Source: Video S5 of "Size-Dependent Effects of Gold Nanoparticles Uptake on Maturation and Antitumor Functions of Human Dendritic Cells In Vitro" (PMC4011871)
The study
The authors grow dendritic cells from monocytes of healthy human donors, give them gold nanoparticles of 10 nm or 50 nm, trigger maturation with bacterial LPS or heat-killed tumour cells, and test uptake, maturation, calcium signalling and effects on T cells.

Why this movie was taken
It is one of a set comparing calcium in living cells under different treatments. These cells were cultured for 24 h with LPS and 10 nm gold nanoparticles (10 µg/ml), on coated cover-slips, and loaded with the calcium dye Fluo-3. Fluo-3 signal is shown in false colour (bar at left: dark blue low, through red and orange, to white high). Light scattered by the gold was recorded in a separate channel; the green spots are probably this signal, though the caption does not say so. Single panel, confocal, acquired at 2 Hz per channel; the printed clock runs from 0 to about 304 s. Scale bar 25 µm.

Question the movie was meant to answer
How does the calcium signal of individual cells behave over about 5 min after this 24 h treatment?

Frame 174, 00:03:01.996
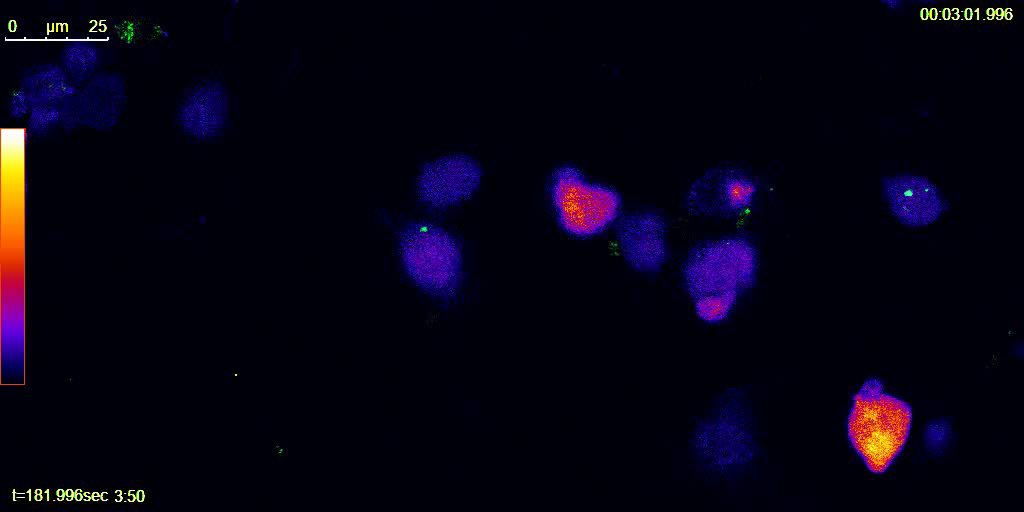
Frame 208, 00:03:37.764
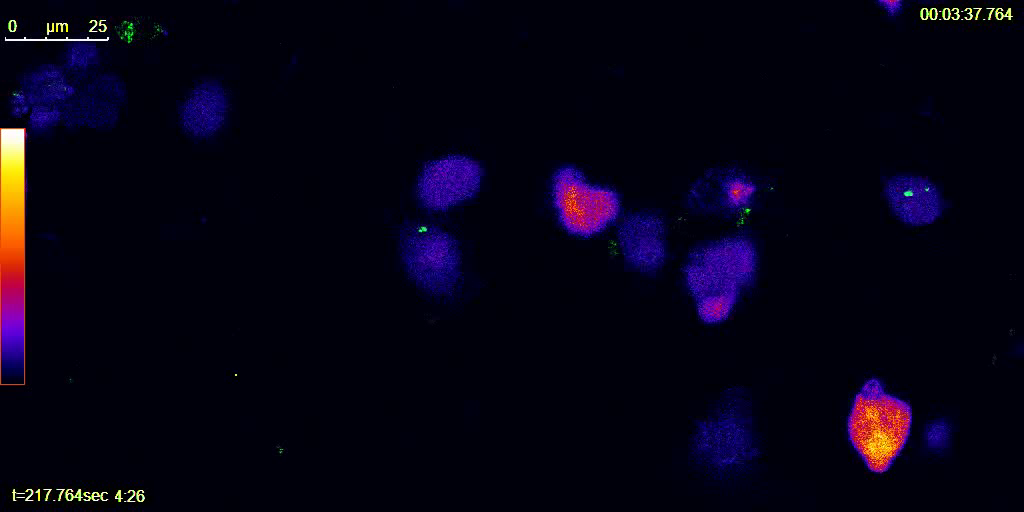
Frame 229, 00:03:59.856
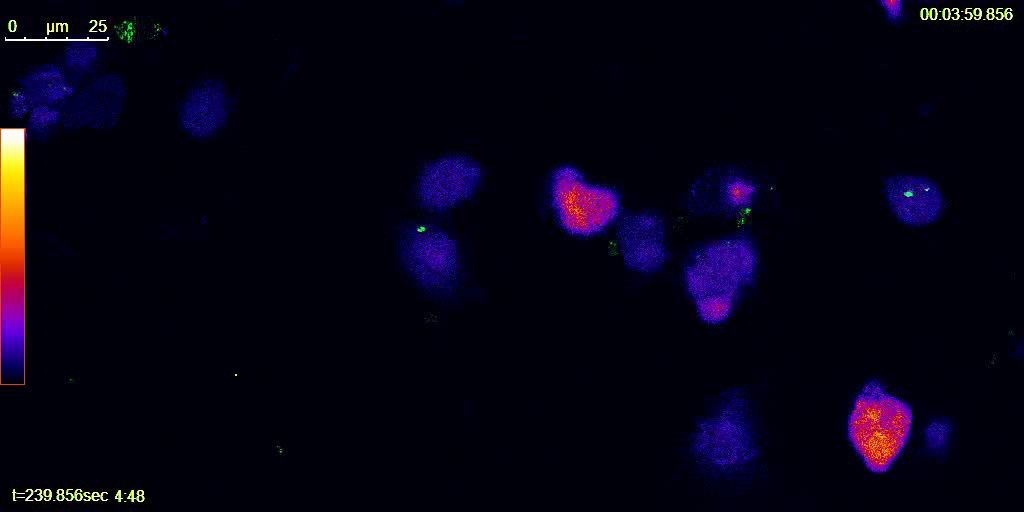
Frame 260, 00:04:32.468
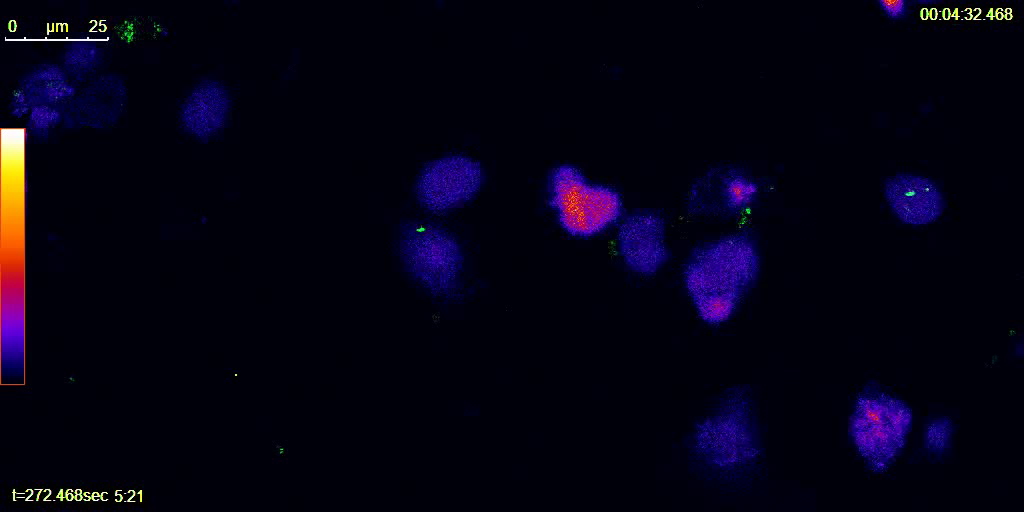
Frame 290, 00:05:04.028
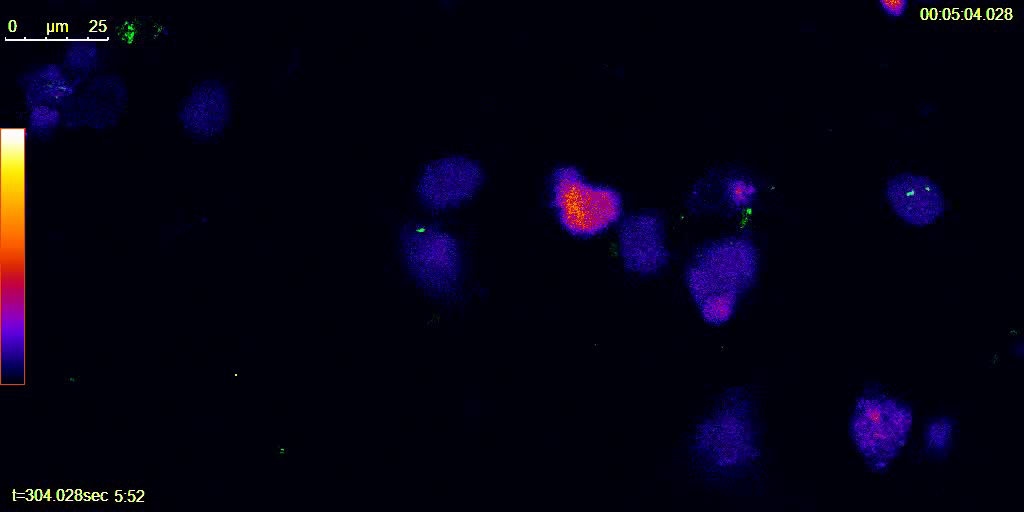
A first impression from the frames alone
A long calcium plateau collapses abruptly with no upward spike before it. Frames: the cell stays high for nearly four minutes, then loses most of its Fluo-3 signal from about 236 to 256 s while its outline and its neighbours barely change. Established: a membrane breach normally lets calcium in, so Fluo-3 should brighten before dye escapes, unless the dye is already saturated. Inference: either calcium was already near dye saturation and the membrane failed, or a sustained entry switched off and the pumps cleared calcium. These mean opposite fates, lysis or recovery. In an LPS plus gold culture, a long plateau ending in lysis could be a death signature that a mean trace would record as a return to baseline.

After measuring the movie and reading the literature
Brightest dendritic cell probably leaks out its dye
After almost four minutes of steady bright calcium signal, one dendritic cell goes dark within about 20 seconds while a faint glow briefly appears in the fluid around it, which suggests that its dye leaked out through a failing membrane rather than that its calcium recovered.

The tests that would settle this, propidium iodide and a final ionomycin step, are missing, and there is one event in one cell. Within that limit the observation is real. After colour-bar inversion, the brightest cell falls 26% by frames 200-215, close to the bleaching-like loss of two quiet neighbours (23% and 21%), so its calcium signal was roughly a flat plateau. From frame 226 (237 s) it loses about two thirds of its signal in some 20 s. No upward step precedes it, the display is not saturated, and neighbours, outline and granules stay put. One correction: the bud attached to the cell collapses with it, but the separate small body to its right does not.

The first reader left lysis and recovery open. The evidence favours release of dye. During the collapse the fluid around this cell brightens. At both key frames inside the event the ring 11-27 µm from its centre rises by 0.95-0.97 blue levels; the other 17 key frames stay within 0.20, and 5,700 random ring tests elsewhere never exceed 0.56. The glow fades with distance and is nearly gone by 268 s. Its size is equal at two moments when the loss rate is equal, while two cells losing signal as fast or faster show +0.02 and +0.11. Re-encoding the film with the halo removed does not recreate it: at most +0.02 in six settings. A first version, which left real glow beside the cell, gave up to +0.41. Clearing calcium from an intact cell should dim its surroundings; spilling Fluo-3 into Krebs-Ringer buffer should brighten them if it contains calcium (inference). A granular remainder, with the nucleus-like zone and bud emptied most, fits dye trapped in organelles, although one intact gold-bearing cell is as granular.

Against it: the halo is about one quantiser step and 2 or more times my diffusion estimate; the final nuclear level also fits a resting cell; decay shape and half-time map do not discriminate and show no rupture site. I put dye release at about 85% and death at about 75%. Pores that later reseal cannot be excluded.

The lack of a spike then has a simple, untested reading: calcium was already high, so membrane failure could mainly subtract signal.

None of five other movies shows such an event, so nothing links it to gold. The source paper plots oscillating cells only, and reports several per cent dead cells in its cultures. Sustained calcium followed by dye loss at membrane failure is described in PMC11633230. This is a probable new case of a known course, with a narrow message: a fall to baseline may be dye loss and should not be read as recovery.

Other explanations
1. Calcium entry stops and pumps clear calcium, dye retained (about 12%). For: the final nuclear level lies among resting neighbours (22-30), the bud keeps about 0.2, the accelerating log-decay fits clearance from near saturation. Against: the local glow, absent around two cells losing signal at the same or higher rate.
2. Dye leaves through large pores or channels in a cell that then reseals and survives (about 10%, counted inside dye release). For: outline and bud persist, signal is not zero. Against: no recovery in the 48 s left. The movie cannot separate this from rupture.
3. Halo is a codec artefact (about 7%). For: it moves in key-frame steps; a first re-encoding that left the real glow close to the cell gave up to +0.41 at coarse MPEG-4 setting. Against: once that margin is also cleared the effect vanishes, at most +0.02; matched-rate cells show none. The original codec and settings are unknown.
4. Halo comes from the lower-left cell, which rises from frame ~205 to ~257. Against: a free 1/r fit puts the source at (888,456), near the collapsing cell at (876,428), though R2 is only 0.25; the far side also brightens (+0.9 at frame 226).
5. Focus, detector or bleaching (under 3%). Against: neighbours unchanged, granules in register.

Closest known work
PMC11633230 (opened), the nearest: Fluo-4-loaded HeLa cells exposed to Bordetella BteA show sustained calcium elevation, then blebbing and permeabilisation, and loss of membrane integrity is noted as a decrease in Fluo-4 fluorescence; glycine prolongs the signal. Same: plateau then dye loss read as membrane failure. Different: cell type, trigger, time scale. Left as new: one dendritic cell, and the extracellular glow timed with the collapse, which the passages read do not mention.
PMC10987646 (opened): membrane rupture and calcium flux in macrophages, bulk Fluo-8; no single-cell collapse in the passages read.
PMC12190224 (title and abstract only): review; early calcium rise as a hallmark of regulated necrosis.
PMC4011871 (source, opened): weak pro-apoptotic effect of GNP10 only at 50 µg/ml and above.
No search hit describes this for dendritic cells with gold; absence from ten searches is weak evidence.

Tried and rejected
- Decay kinetics as a test of pump against leak: rate rises from 0.05 to 0.2 per s, which both allow.
- Half-time map for a rupture site: half-times mostly 242-248 s, nucleus earliest, no edge-to-centre front.
- Plateau ripples as live oscillations: correlate up to 0.86 with another cell, probably instrumental.
- Plain ring signal across all frames: stepped by key frames, so key frames only.
- Outward spread of the halo: the farthest blocks rise only at key frame 241 (+0.08 then +0.50), but reach +0.46 at quiet key frame 61, so not usable.
- First re-encoding control (up to +0.41 at one setting) left real glow beside the cell; repeated with it cleared.
- Halo test in S1, S2, S4, S6: background SD too large.
- Propidium iodide and ionomycin: not possible here.

